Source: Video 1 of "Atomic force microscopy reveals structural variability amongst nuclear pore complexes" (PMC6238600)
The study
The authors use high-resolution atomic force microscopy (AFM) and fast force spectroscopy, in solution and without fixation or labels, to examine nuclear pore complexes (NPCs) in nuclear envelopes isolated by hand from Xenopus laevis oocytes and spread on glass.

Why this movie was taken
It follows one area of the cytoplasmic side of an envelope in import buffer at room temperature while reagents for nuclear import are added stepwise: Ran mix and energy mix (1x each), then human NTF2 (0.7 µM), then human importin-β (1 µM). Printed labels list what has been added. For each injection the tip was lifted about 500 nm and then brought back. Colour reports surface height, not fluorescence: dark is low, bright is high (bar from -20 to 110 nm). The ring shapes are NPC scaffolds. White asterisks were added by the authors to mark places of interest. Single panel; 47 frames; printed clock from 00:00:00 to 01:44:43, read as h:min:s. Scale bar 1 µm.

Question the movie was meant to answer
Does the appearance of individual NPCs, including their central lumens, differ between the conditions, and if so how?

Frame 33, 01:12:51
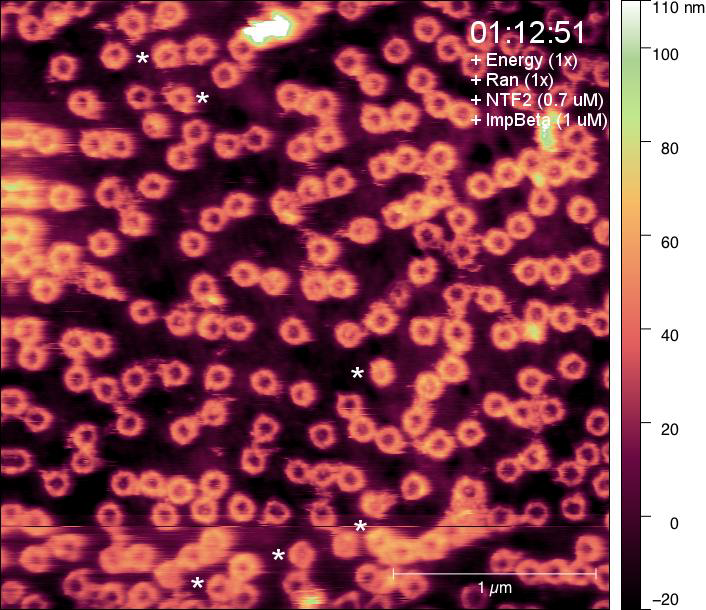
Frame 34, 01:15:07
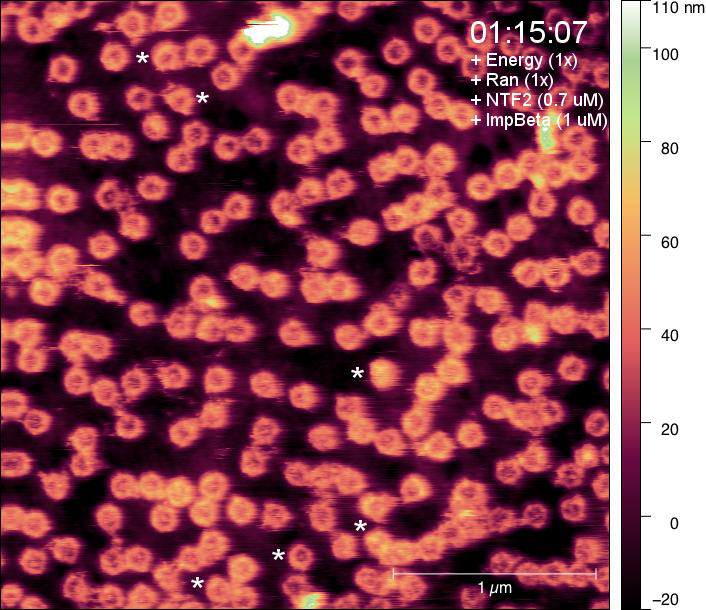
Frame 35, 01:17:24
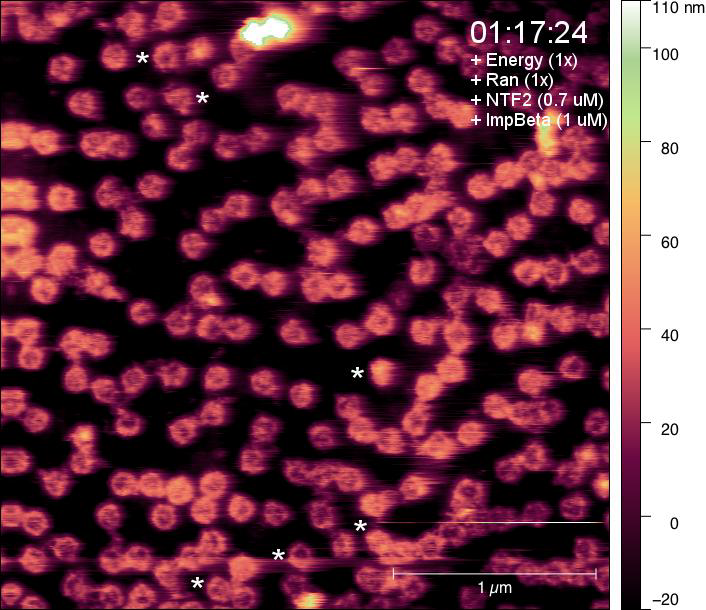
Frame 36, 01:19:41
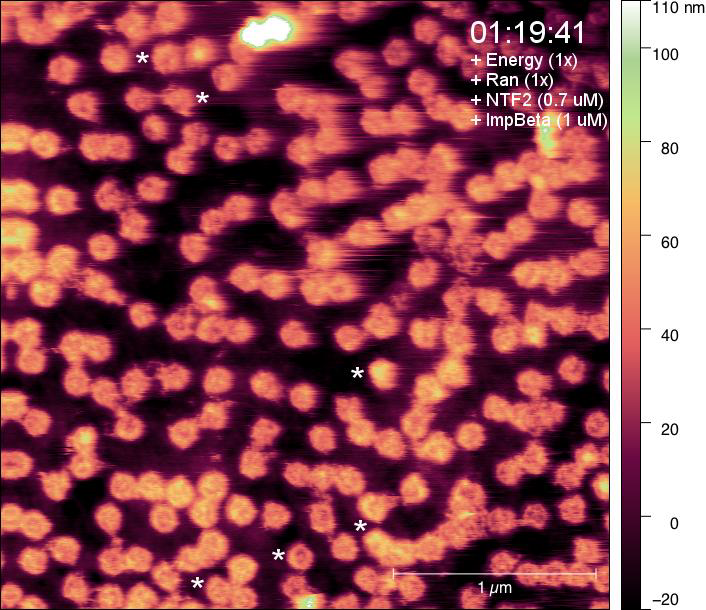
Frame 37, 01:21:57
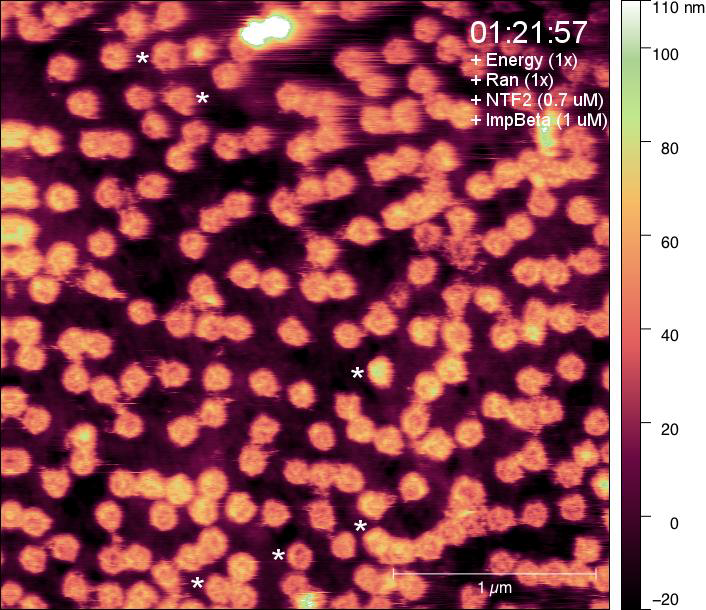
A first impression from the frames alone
Importin-β is followed within about three scans by lasting filling of most lumens, which outlives the blur that came with it. Seen: lumens that stayed about 23–24 nm below their rims for over an hour in Ran and NTF2 become shallower in the first importin-β scan and reach rim level by frame 36. From frame 41 the rings are separate and round again and outer diameter is back to its earlier value, yet the lumens do not reopen. Known: importin-β has several FG-binding sites and accumulates in FG layers. Inference: receptor is held in the FG meshwork of whole, membrane-embedded pores, or it stiffens that meshwork so the tip rides higher. Added mass and stiffening would both read as height, so this movie cannot separate them.

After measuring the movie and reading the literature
Importin-β fills nearly all nuclear pores lastingly
Within about seven minutes of adding the import receptor importin-β, the hollow centres of most nuclear pores (126 of 146 measured) rise to about rim level and stay there for the rest of the recording, which is the main result the authors themselves report for this movie.

What is not tested comes first: neither this movie nor the paper images labelled importin-β, an inert protein or a non-binding mutant, and RanGTP attempts were inconclusive. The filling itself is seen; that it is receptor bound to FG-nucleoporins is inferred.

Nuclear pores are lined by disordered FG-nucleoporins that bind import receptors. The reader saw hollow pore centres fill within a few scans of importin-β and stay filled. This is real, and is the result the movie was published to show.

I converted colour to height and followed 146 pores chosen as rings before addition. Lumens lay about 25 nm below their rims through buffer, Ran/energy mix and NTF2. Median depth then fell to 20.8, 9.8, 2.5 and 0.2 nm in frames 33 to 36 and stayed between about 0 and -3 nm. By frames 41-47, 126 of 146 were within 5 nm of rim level or above it, against 2 of 146 before. Lumens rose by a median 33 nm and rims by 4.5 nm.

The obvious artefact is a fouled tip, since scans after addition are blurred. By frame 41 outer radius and edge steepness are nearly back, though by frame 47 edges are again slightly softer. A simulated tip blunt enough to flatten lumens gives edges several times shallower than seen. The NTF2 injection used the same lift and return and softened the image somewhat, without filling.

Against a clean reading: 20 of 146 pores keep a reproducible dip over 5 nm; six gained under 10 nm, some already shallow; one shows a hole at the end. 'Most', the reader's word, fits better than the paper's 'all'. Rims dipped briefly after injection. The time constant of a few minutes depends on the fit, scan direction and mixing, so it is not a binding rate.

The paper states that all pores fill and remain filled and plots averaged profiles from this movie (Fig 3D, H). It shows filling after six washes (Fig S7), height and stiffness changes in force maps (Fig 4), and the same model as the reader's (Fig 5). Its force maps address mass versus stiffening better than the movie can, without fully separating them.

Related work agrees: Kap95-restored plugs in yeast pores, a long-lived importin-β pool in permeabilised cells and slow Kapβ1 release from FG brushes. The finding is confirmed, reasonably interpreted and already reported; as a new lead its interest is low.

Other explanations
1. Blunted or fouled tip that cannot enter lumens: about 2% as main cause. For: edges blur in frames 33-40 and are not fully restored by 47. Against: a simulated blunt tip needs an apex radius over 100 nm to flatten lumens, and slope then falls to about 0.3 (measured 1.4-1.6 in frames 41-47); Gaussian blur that flattens them gives 0.4-0.66. Fig S7 used re-engagement. A tip altered in some way other than simple blunting was not simulated.
2. Re-engagement, drift or colour-scale artefact: under 1%. NTF2 injection used the same lift and gave a rim dip and softer edges (slope 1.61 to 1.30) without filling. Frame 35 has a low baseline (25% of pixels near the floor), but depth is measured within each pore.
3. Stiffening without added mass: about 4% as sole cause; likely contributes, since Fig 4 shows height and stiffness both change.
4. Non-specific protein deposition: about 3%. For: rims rise 4.5 nm and no inert-protein control exists. Against: gain is concentrated in lumens; NTF2 gives none.
5. Cytoplasmic filaments folding over the lumen with bound receptor: possible contributor, not separable by height.

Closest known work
PMC6238600 (opened; source): same movie, observation and explanation. What is left beyond it is the time course and the 20 of 146 incompletely filled pores.
PMC12717009 (opened in passages; nearest other work): Kap95 at 0.1-1 µM restores, dose-dependently, a raised central plug in isolated yeast pores by high-speed AFM; differs in species, preparation, and a mobile plug rather than whole-lumen filling.
PMC4375889 (opened in passages): an importin-β pool stays at the pore for many minutes, with slower turnover without Ran; fluorescence, no topography.
PMC4336380 (opened in passages): Kapβ1 extends Nsp1 brushes at µM dose, with a slow phase of half-life about 15 h; NTF2 collapses brushes; planar layers, not whole pores.
Bestembayeva 2015 is cited by the source for similar importin-β stiffness effects; not found in PMC search, not opened.

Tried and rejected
Blunt-tip dilation (5-250 nm) and Gaussian blur do not give filled lumens with sharp edges. NTF2 injection as sham re-engagement: no filling. Changing the pore-detection threshold: no effect. Prior depth does not predict final depth (Spearman -0.10, p 0.24). Scan direction from drift: not determined. Exponential fits under four scan directions: best is alternating with first scan upward, SSE 37.8 against 38.7-43.2, too weak to claim; fitted plateaus are slightly negative. First registration attempt failed on a software argument and was repeated.

